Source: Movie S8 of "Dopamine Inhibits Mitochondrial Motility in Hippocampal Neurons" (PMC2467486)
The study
The authors culture hippocampal neurons from E18 rat embryos, label their mitochondria with a fluorescent protein, and film segments of axon before and after adding drugs that act on dopamine or serotonin receptors. They class each mitochondrion as stationary, oscillatory or directionally moving, and measure its speed.

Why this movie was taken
It is the after-treatment half of a pair; Movie S7 is the before-treatment half. The cells received haloperidol (10 µM), a dopamine D2 receptor antagonist, with no dopamine added. Mitochondria carry MitoEYFP, delivered by lentivirus (shown green). Single panel, widefield fluorescence, 63× oil objective. The paper does not explain the blue lines; they appear to be drawn on to bound the axon segment of interest. Frames were taken every 30 s. The caption says two hours, but the printed clock (apparently h:min:s) runs from 00:00:00 to 00:45:25 in the usable frames. No scale bar or label for the direction of the cell body is seen in the frames supplied.

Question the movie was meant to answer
How do mitochondria in the axon behave over time when D2 receptors are blocked, and does their movement differ from before treatment?

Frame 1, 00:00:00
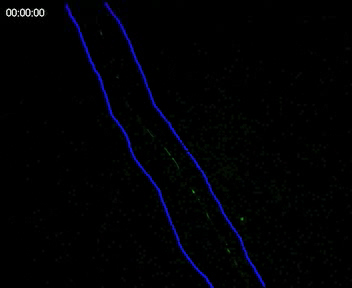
A single hippocampal axon is holding its mitochondria in a spaced, single-file row, the usual way a thin neurite distributes ATP supply and calcium buffering along its length. MitoEYFP marks only these organelles, so the axon itself is unseen and its course is inferred from their alignment. Mid-segment mitochondria are thin and elongated, including two lying nearly end to end or one long organelle with a faint gap; the others are short rods or dots separated by long empty stretches. A bright spot outside the outlined segment could be a mitochondrion in another neurite or debris.

In other work, kinesin-1, linked through Miro and Milton/TRAK, carries axonal mitochondria outward along microtubules, dynein returns them, and docking holds many still. D2 receptors couple to Gi, lowering cAMP, and can also signal through Akt and GSK3β, a kinase implicated in motor regulation. Haloperidol is already present without added dopamine, so the test is whether basal D2 signalling sets motility. If it restrains transport, blockade should release more mitochondria; if there is little tone, little should change.

One frame cannot separate docked from moving organelles, and without a marked cell body, outward and inward travel cannot be assigned. This is the positional baseline within the treated period.

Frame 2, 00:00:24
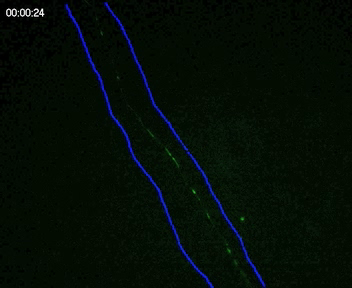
The axon's visible mitochondria are holding their places: over 24 s the elongated pair, the short rods and the dots keep the same order and spacing, with no displacement beyond a slight jitter. In other neurons, motor-driven mitochondria commonly cover several micrometres or more in this time, so these are probably docked, perhaps by syntaphilin, or paused between runs. The interval is too short to tell those apart, and it gives no sign yet that D2 blockade has quickly set the row in motion.

MitoEYFP looks stronger along the whole axon, but the background and the spot outside the segment rise too, so this is an imaging change rather than a gain in mitochondrial mass. It does reveal faint threads between the brighter organelles. The stretches I called empty may therefore hold thin or slightly out-of-focus mitochondria, and the dim threads should not be read as new arrivals.

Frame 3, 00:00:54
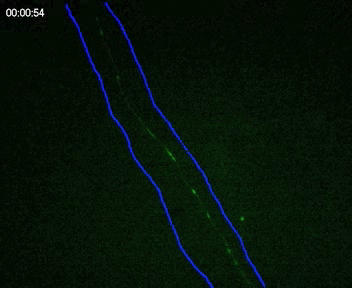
The axon still holds most of its mitochondria in place, but the elongated pair at mid-segment has become more compact. Its upper end is fixed, while the lower end has drawn back by roughly a quarter to a third of the pair's length, and the gap between the two has nearly closed. The lower mitochondrion has probably slid toward its partner, so that they now abut or overlap. The film of this same axon before treatment ends with a separate, elongated mitochondrion arriving at this very spot below the upper one, which makes a single shortening organelle unlikely. A short motor-driven step or a slackening tether could move it. Contact can precede fusion, but these frames cannot show that their membranes or contents have joined.

My earlier reading of the pair as probably docked therefore looks too firm for its lower member, which is better read as a traveller finishing a run that began before the drug. With the neighbouring rods and dots unmoved, this shift cannot be credited to D2 blockade.

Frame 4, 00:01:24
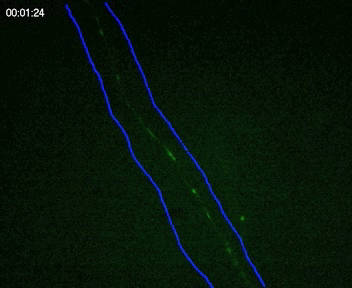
The axon's mitochondria are again holding position. The mid-segment pair stays compact, with neither a continued slide nor a return of the lower end to where it began. That supports a brief local adjustment that stopped, rather than the start of a run. The lower mitochondrion may have lost its motor drive or met its partner or a tether, though if this is one organelle, it has simply kept its shortened shape. The pair still shows no sign of having fused.

The rods and dots on either side keep their order and spacing, so no visible organelle has travelled along the axon in this half minute. The fine threads and ends look softer, probably from slight defocus, so the faint specks nearer the top of the segment cannot be counted as arrivals. About a minute and a half into the recording, the row remains mostly stationary with D2 receptors blocked, but the sample is still too short to judge whether the drug matters.

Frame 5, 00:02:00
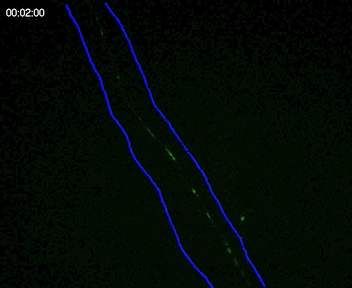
The axon's mitochondria stay put for another 36 s: the mid-segment pair, the short rods and the dots all keep their order and spacing, and no organelle has visibly travelled. Overall signal and background haze fall together, so this is an imaging change rather than loss of MitoEYFP or of mitochondria.

The darker background helps with one earlier doubt. The stretch of axon that the lower tail had occupied is now empty, although fainter dots elsewhere in the axon are resolved, so the tail was not merely hidden by haze or blur. A real small slide that then stopped fits better, but two abutting organelles and one shortened organelle still look alike in this frame.

Small dots beside the rods in the lower axon are distinct again. They were already present at the start, so they are neighbouring mitochondria, not products of fission or arrivals. Holding still for this long favours docking over brief pauses, but says nothing yet about D2 blockade.

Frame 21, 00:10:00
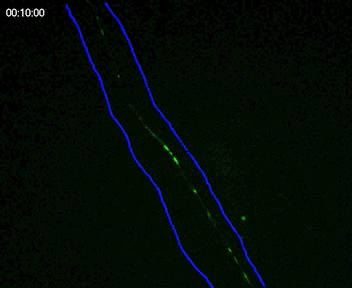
The axon is bringing mitochondria into the segment and running them past a docked row. Two bright organelles enter near 04:24 at the end beyond the lower dots, at first overlapping as one body. They draw apart, overlap again and separate by clear gaps, so they are two mitochondria rather than one pinched one. In about five and a half minutes they cover half the visible segment, passing every lower resident. By 10:00 the leader overlies the mid-segment pair and the follower lies at its lower end. The short rod below the pair stayed put and dimmed again once they had passed, so the brighter pair now seen is mainly cargo overlapping residents.

Advance was uneven, fastest just after passing the rod and slower near the pair, but always in the same direction. That suggests microtubule motor transport rather than drift. Dynein or kinesin could be responsible, since the cell body is unmarked. Crowding or competing motors may cause the slowing, and fusion cannot be judged.

Ahead of them, a dim, thin mitochondrion stretches or slides forward from the pair from about 04:00. The docked majority is therefore not evidence that transport is off, as the quiet first two minutes might have suggested. D2 blockade permits directed runs, but whether it promotes them requires comparison with the untreated half.

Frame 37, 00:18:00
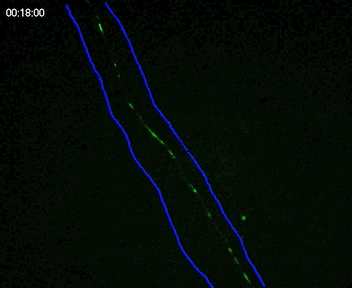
The axon holds its two bright travellers at the mid-segment pair for several minutes and then sends one on. The leader stops at the pair's leading end from about 10:24 to 14:24; the follower waits at the lower end until about 12:54, then slides up to join it. At 14:54 a bright rod pulls away in the same direction as before. It slows near 16:00, then speeds up, and by 18:00 lies about two fifths of the visible segment beyond the pausing place, having passed stationary dots. It is one of the two earlier bodies, though overlap hides which, and exchange between them cannot be excluded. What it leaves dims within about a minute to thin pieces. The pause and release suggest motors escaping a tether, crowding or opposing motors, though which applies is a guess.

From about 11:24 several smaller organelles also come in past the lower residents, all going the same way. The small rod now just beyond the pair is probably one of them. Another seems to stop beside the short rod below the pair near 16:00, giving it a tail. The residents there keep their positions, so a mobile minority is passing a stable row. The repeated same-way runs suggest a directional bias, but this alone cannot be credited to D2 blockade.

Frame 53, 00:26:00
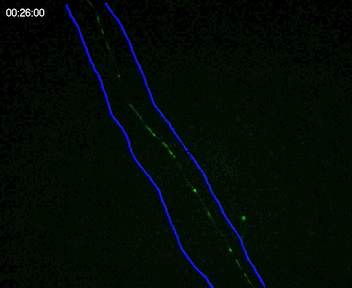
The axon carries a new bright mitochondrion through the whole segment while the row below the pair stays docked. The rod that ran ahead at 18:00 leaves past the far end within about a minute, and smaller followers are gone soon after 19:24. The new one enters at 18:00 beyond the lower dots, passes the mid-segment pair near 21:00 without stopping, waits almost a minute among residents near the exit and slips out by about 25:25. It needs some seven and a half minutes for the crossing, pause included, and travels in the same direction as before.

Two thin, dim mitochondria move more slowly the same way. One runs ahead of the bright organelle and lingers before the exit. The other creeps from the leading edge of the pair and by 26:00 lies clear of it, separated by a gap. It probably gained net motor pull over a tether, though fission from a longer organelle is possible.

The pair now looks like several short pieces, perhaps because overlapping cargo has left; division was not seen. One middle piece edges slightly backward, far less than a run. The bright resident below has lost its tail and looks like a dot, probably as the neighbour beside it left or faded. The directional bias strengthens, but its link to D2 blockade still needs the untreated half.

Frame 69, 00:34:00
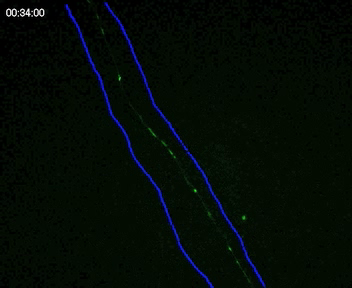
The axon runs another mitochondrion past its docked row, in the same direction as the earlier runs. A compact, bright organelle enters at the end beyond the lower dots near 27:25 and advances steadily past every resident. It reaches the leading part of the mid-segment pair at 32:00, slows there for only about half a minute, then speeds up. By 34:00 it has covered about three quarters of the visible segment and reached a small, dim resident that had stayed still during its approach. The bright spot there is therefore mainly overlap so far; whether it docks, fuses or passes on cannot yet be told.

The pair did not launch this organelle: its short pieces are the same before and after, and the cargo never stopped among them. The slight braking fits crowding or brief motor competition, and shows that the site which held two earlier travellers for minutes does not hold every one.

The thin mitochondrion that had separated by 26:00 moves on, hesitates beside the same dim resident near 28:00–29:00 and leaves past the far end by about 31:25; the other thin one goes shortly before it. Below the pair, the row stays docked. Directed transport thus persists beyond half an hour on the clock under D2 blockade, though any increase still needs the untreated half.

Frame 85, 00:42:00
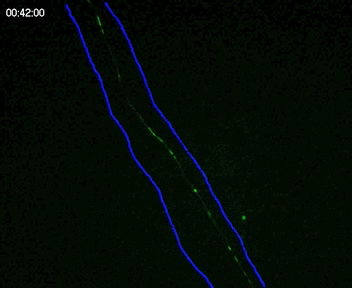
The axon carries another mitochondrion through almost the whole segment past its docked row, again in the same direction. The compact one seen at 34:00 does not dock: it leaves the dim resident and is out of the segment just after 34:55, so their shared brightness was transient overlap and lasting fusion there is unlikely. A new, elongated organelle enters beyond the lower dots near 36:25. It passes the short rod at 38:00, crosses the mid-segment pair at 38:55 without stopping and by 40:00 is well beyond it. It then advances by about a quarter of the segment in two minutes and slows as it overlies dim residents near the segment's end. Crowding, a local tether or competing motors could brake it there.

Its late entry and greater length make it a different organelle from the compact one. Two crossings within about fifteen minutes show that transport supplies this stretch in separate units rather than as a steady stream.

The pair's middle piece has slid a short way forward to join the leading pieces, leaving a clearer gap before the trailing piece. The row below stays in place. Late in this recording, D2 blockade still permits directed transport by a minority; whether it increases it cannot be judged here.

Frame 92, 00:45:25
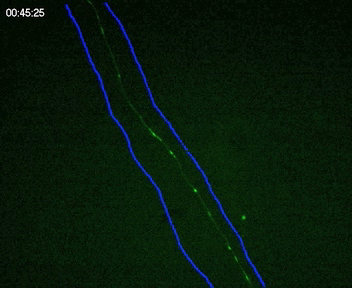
The axon clears its latest traveller, again in the same direction. The elongated mitochondrion that had slowed among dim residents holds there until about 42:55, reaches the segment's far end by 43:25 and is gone by 44:00, leaving the residents it had overlapped unchanged. Its slowing was therefore a brief pause rather than docking. Motors probably overcame crowding, a weak tether or opposing motors.

At the opposite end, a brighter, compact organelle comes into the segment at 43:25 and creeps inward the same way, advancing only about one per cent of the segment's length by 45:25. It is far slower than the runs, as if held by a tether or moved by weakly engaged motors. The rest of the axon is quiet. The pair's middle piece has come to lie against the leading ones, which gives a brighter centre with thin ends, and the row below holds.

Under D2 blockade, then, this axon keeps a stable docked majority and a mobile minority whose visible runs all go one way. Whether haloperidol raised that traffic, or basal dopamine tone was too low for it to matter, depends on comparison with the before-treatment half.

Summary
This axon keeps most of its mitochondria docked in a spaced row, which can supply ATP and buffer calcium locally, while a minority travel past them. From 00:00 to 02:00 nothing ran; only the lower member of the mid-segment pair slid up to its partner, probably ending a run begun before the drug. Two bright organelles entered near 04:24, reached the pair by 10:00 and paused there; one ran on from 14:54 and left soon after 18:24. Smaller ones followed. Three more organelles then crossed essentially the whole segment: about 18:00–25:25, 27:25–34:55 and 36:25–43:25, each taking seven to seven and a half minutes. Thin, dim mitochondria crept out more slowly. Every run went the same way. Motors probably compete with anchors such as syntaphilin, which holds axonal mitochondria to microtubules in other work (PMC4930613), but neither is labelled. The row below the pair stayed in place to 45:25. The file goes on to about two hours, and at least six more clear runs before about 01:40 also go this way; after that, blur limits reading.

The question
With D2 receptors blocked, this axon's mitochondria are mostly stationary, with a minority moving intermittently in one direction. The near-unchanged residents at 00:00, 10:00, 34:00 and 45:25 show the first part; the tracked crossings show the second. Movie S7 shows the same axon before treatment, with the same residents, so a comparison is possible. Before the drug, runs went both ways: most went in the direction seen here, but at least three long runs went the opposite way. After it, no long opposite run is seen. The count of same-way runs changes less clearly. About two organelles crossed the gap below the pair in the first 45 minutes of S7 and about six in its last 45, against about seven in the first 45 minutes under haloperidol. Traffic had thus risen before the drug was added. The pair of movies fits sustained or slightly greater one-way transport under D2 blockade, but does not show a clear jump. One axon, counts by eye, no scale bar and no vehicle control prevent a firm conclusion.

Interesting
The pair may sometimes stop cargo. Two travellers waited there for three to four minutes, but the next three bright ones passed without stopping, and others paused near the exit instead. Crowding, a synaptic bouton or local calcium acting on Miro could be responsible. I am confident of the pauses, but not that the site is special. Imaging a presynaptic marker and calcium alongside MitoEYFP, or using calcium-insensitive Miro, would test this.

The opposite runs vanish after treatment. D2 blockade might shift the balance between kinesin and dynein, or the few opposite runs may simply have ended by chance, with time in culture, or after handling. The outward or inward sense is unknown. Marking the cell body, filming many axons with vehicle alone and inhibiting each motor separately would help.

Residents shift a little without leaving. One piece of the pair edged backward, then slid forward to join its neighbours, while a rod below gained and lost a tail as small organelles came and went. Small slides explain much of what could look like fission or fusion, but overlap keeps my confidence moderate. Photoactivating one mitochondrion would show whether contents mix.

